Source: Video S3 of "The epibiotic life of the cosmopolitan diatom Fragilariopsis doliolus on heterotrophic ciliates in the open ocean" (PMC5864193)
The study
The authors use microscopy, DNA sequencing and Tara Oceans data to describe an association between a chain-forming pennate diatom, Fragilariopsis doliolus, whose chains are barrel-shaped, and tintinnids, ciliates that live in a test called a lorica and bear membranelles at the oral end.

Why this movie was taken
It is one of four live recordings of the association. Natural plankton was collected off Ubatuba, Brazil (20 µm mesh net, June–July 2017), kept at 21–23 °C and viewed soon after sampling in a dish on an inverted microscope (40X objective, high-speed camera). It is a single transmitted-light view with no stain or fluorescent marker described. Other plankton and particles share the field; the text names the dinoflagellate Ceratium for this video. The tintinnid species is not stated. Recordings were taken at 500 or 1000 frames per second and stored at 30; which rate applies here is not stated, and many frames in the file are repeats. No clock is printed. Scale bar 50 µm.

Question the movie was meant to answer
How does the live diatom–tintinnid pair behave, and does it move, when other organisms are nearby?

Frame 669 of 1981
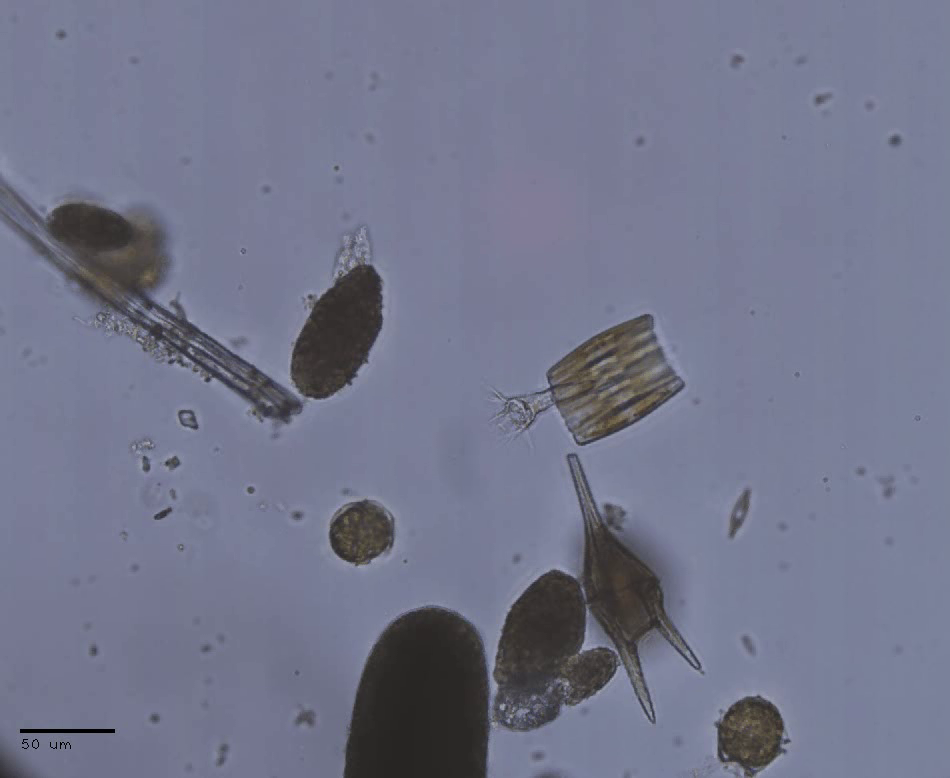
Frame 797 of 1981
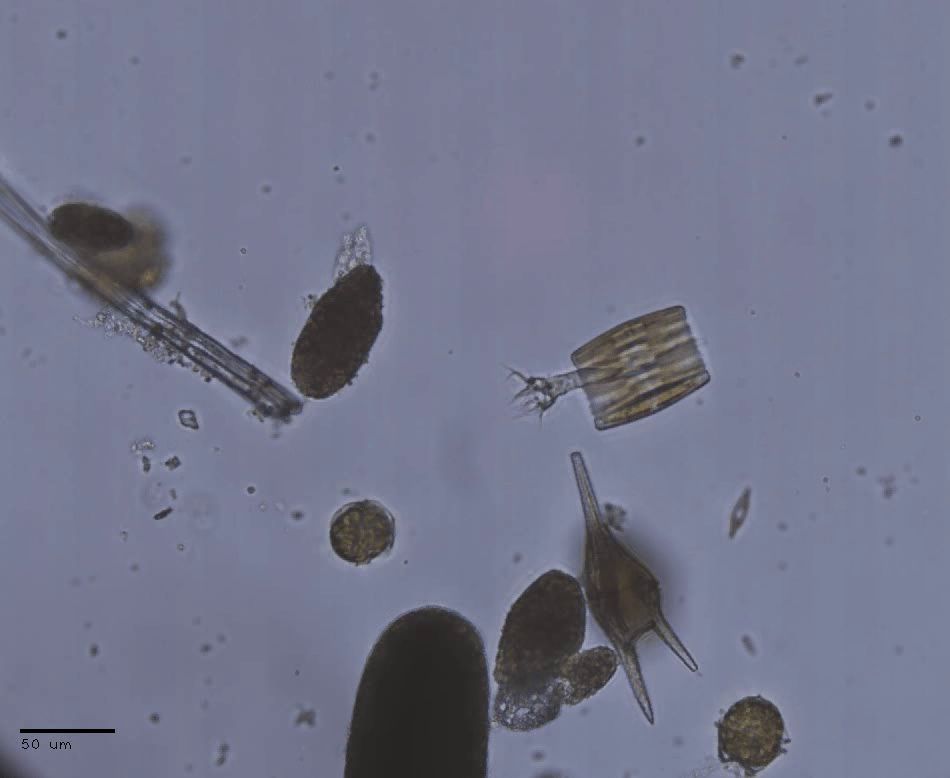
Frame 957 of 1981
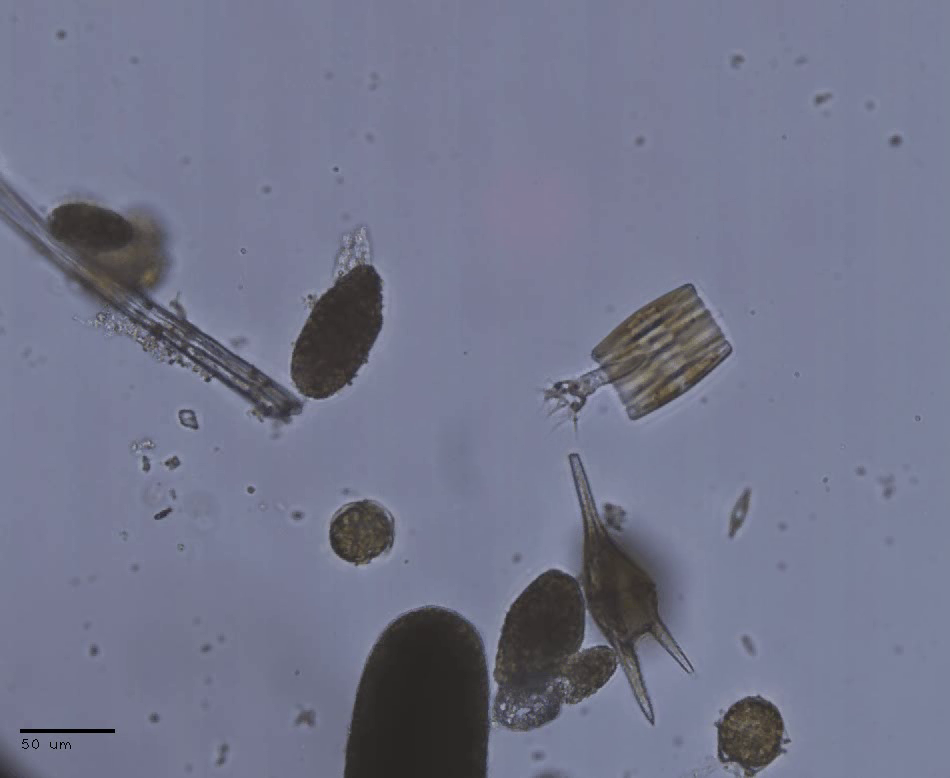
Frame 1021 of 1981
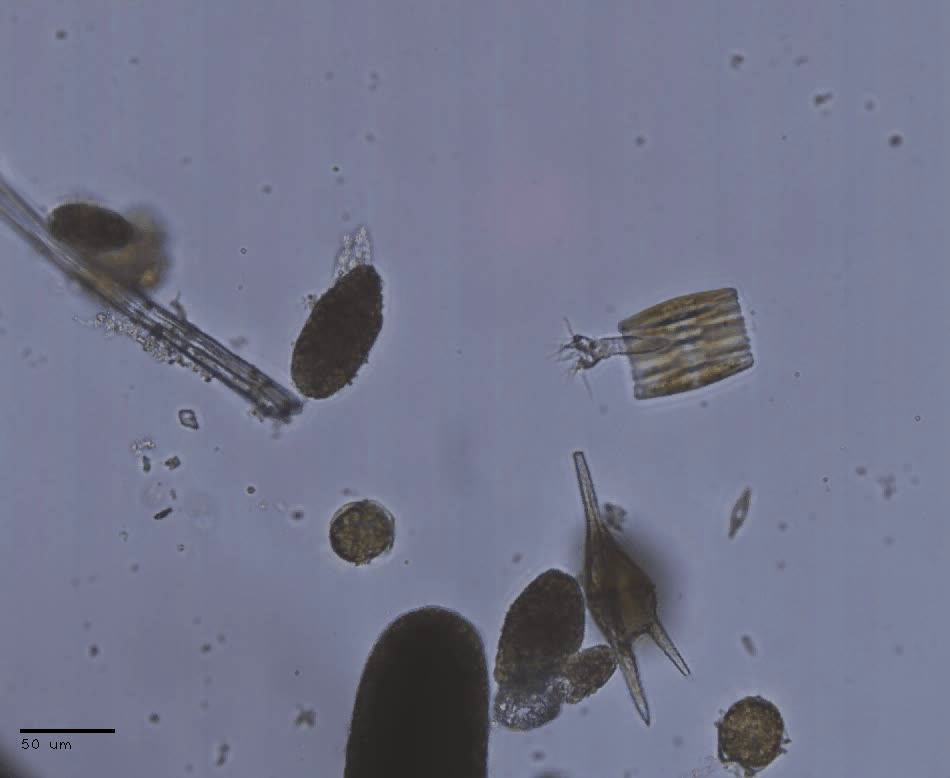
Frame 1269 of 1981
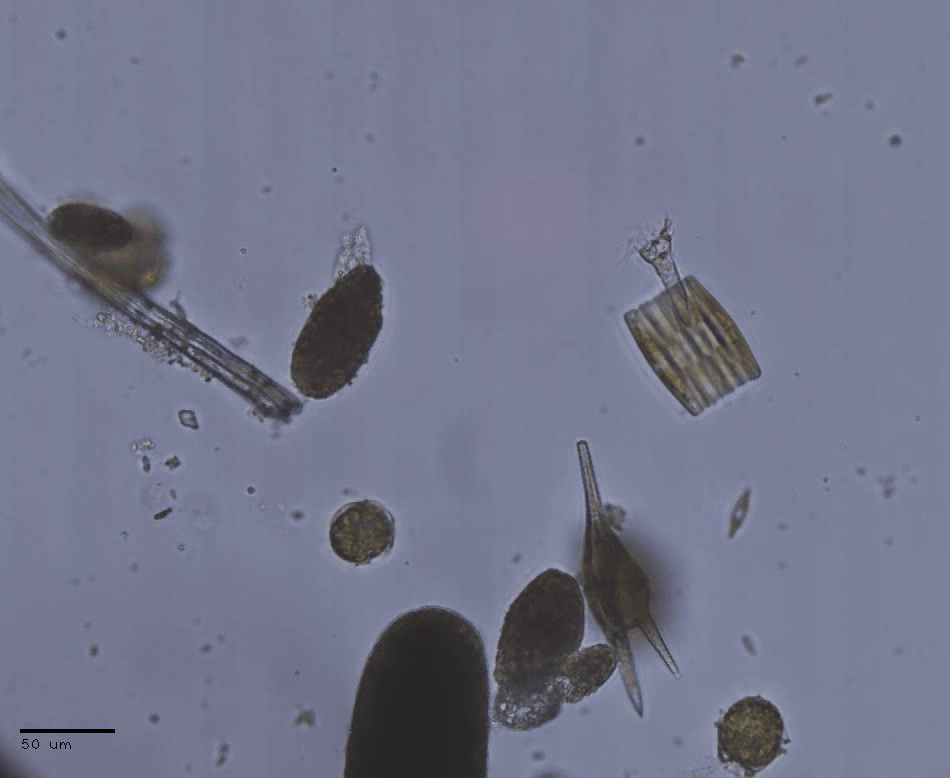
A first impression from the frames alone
The horn tip is kicked away in the same few frames as the second, faster reversal. Around 906 a thin membranelle spans the last few micrometres to the horn tip. Near 920 the tip jumps about 2 µm away, neighbouring debris stays still, and the pair begins backing at about twice the earlier average pace. By 1021 the tip has drifted back. The barrel rim is well clear, so the interaction is at the crown. Inference: either a membranelle pushed physically off the horn, or the horn acted as a passive probe of a sudden forward jet from reversed beating. It could show when thrust reverses even though strokes are unresolved.

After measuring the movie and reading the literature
Dinoflagellate jolted as touching ciliate starts backing away
In one event, a dinoflagellate was suddenly turned by about 2 micrometres at its horn tip while the beating crown of a diatom-carrying ciliate was at the tip, and in the same few stored frames the nearly motionless ciliate began to back away; what pushed the horn is not settled.

This is one event in one pair. No available test separates a push from a jet, and the cause of the retreat is untested.

The pair had backed off once before, after its barrel rim met the Ceratium horn near frames 561-601. By 849-917 it was almost stationary with its crown turning towards the horn tip. So the event is a second retreat from standstill, not a reversal out of fast swimming.

Membranelles come close to the tip at 897, 905 and 913 without moving it. Between 917 and 921 the tip steps 1.83 µm, and a bent membranelle ends on its corner. None of 473 other sampled steps reaches 0.96 µm. Over 16 frames the excess is smaller: 2.78 µm against a null maximum of 1.69. Static bodies do not move, although the clump beside the horn shifts about 0.6 µm, contrary to the first reader. The opposite horn and far body edge move the other way, so the Ceratium turned as a rigid body. It later drifted back beyond its start, which is not elastic recoil.

The barrel's motion is marginal at 921 and clear at 925. With every fourth frame and a 12-frame compression cycle, the two starts coincide but cannot be ordered. The claim that the second retreat is twice as fast does not survive matching from onset: the ratio runs from 0.95 to 1.4.

A direct push is my preferred reading at about 50%. A membranelle is close to the tip in every sample from 913 to 941, through the whole displacement. Against it, three of four earlier approaches did nothing, closeness in projection is not touch, and in Video S2 a crown beside diatom rods gives no comparable jolt in the tracked parts of the chain. A jet from reversed beating (about 30%) would explain the failed approaches, but no tracer near the crown can show it. The Ceratium's own movement remains possible at about 15%.

In Video S4 the pair reverses with no visible crown contact, so such contact is not needed for backing. The paper already says membranelle encounters with Ceratium change direction in this video. Touch-triggered backing, with many touches ineffective, is known in Paramecium. What is left as new is a single rigid jolt of the neighbour, coincident with the start of the retreat. The undecimated recording, with beads and a flexible fibre at the crown, would be the deciding test.

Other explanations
1) Forward jet from beat reversal, about 30%. For: displacement is roughly forward of the crown and opposite to the retreat; earlier close approaches without backing did nothing. Against: no usable tracer within 60 px of the crown; static particles 90-130 px away show no jet but may be stuck to the dish; the S4 rod does not move at reversal, though it is out of the crown's reach.
2) Ceratium's own movement, about 15%. For: it drifts and rolls throughout and the tip overshoots its start. Against: 0 of 473 other steps approach this size.
3) Codec or tracking artefact, about 5%. There is a 12-frame image-difference cycle, but null steps do not differ with its phase, and the turn is visible by eye.
Stage drift is excluded. Horn-first order (921 against 925) is one sample and not trusted.

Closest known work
PMC5864193 (opened): same movie; membranelle encounter with Ceratium and direction change already stated. Left as new: the rigid turn of the Ceratium and its coincidence with the start of backing, n=1.
PMC10206458 (opened, passages): nearest outside result. Paramecium backs off pillars; about 10% mechanically triggered, a third of contact responses instantaneous, two-thirds delayed about 150 ms. Same: contact then backing, many contacts without it. Different: other ciliate, fixed obstacles.
PMC8208649 (opened, passages): anterior touch depolarises Paramecium, cilia reorient, cell backs. Mechanism class only.
No tintinnid equivalent in the searches; these cover open papers' titles and abstracts only.

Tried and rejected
First 'par' particle template noisy (about 3 px), replaced by a better-centred one that is still. Tip jumps of 4.3 µm at 565/605 are tracker overlap with the rim. Jet tracers: blobs within 60 px of the crown had unusable correlation; those near the barrel were parts of it. Elastic recoil: rejected, the tip overshoots. General coupling of tip to pair motion: signs disagree at 21-181, agree at 625-1081. 'Twice as fast': not kept after onset matching. My earlier 'visible gap from 925': narrowed, since something dark stays within the near-tip strip to 941. S2 star_rod step of 4.3 px: low correlation (minimum 0.77), not interpreted. A check failed and a check returned nothing; rerun.

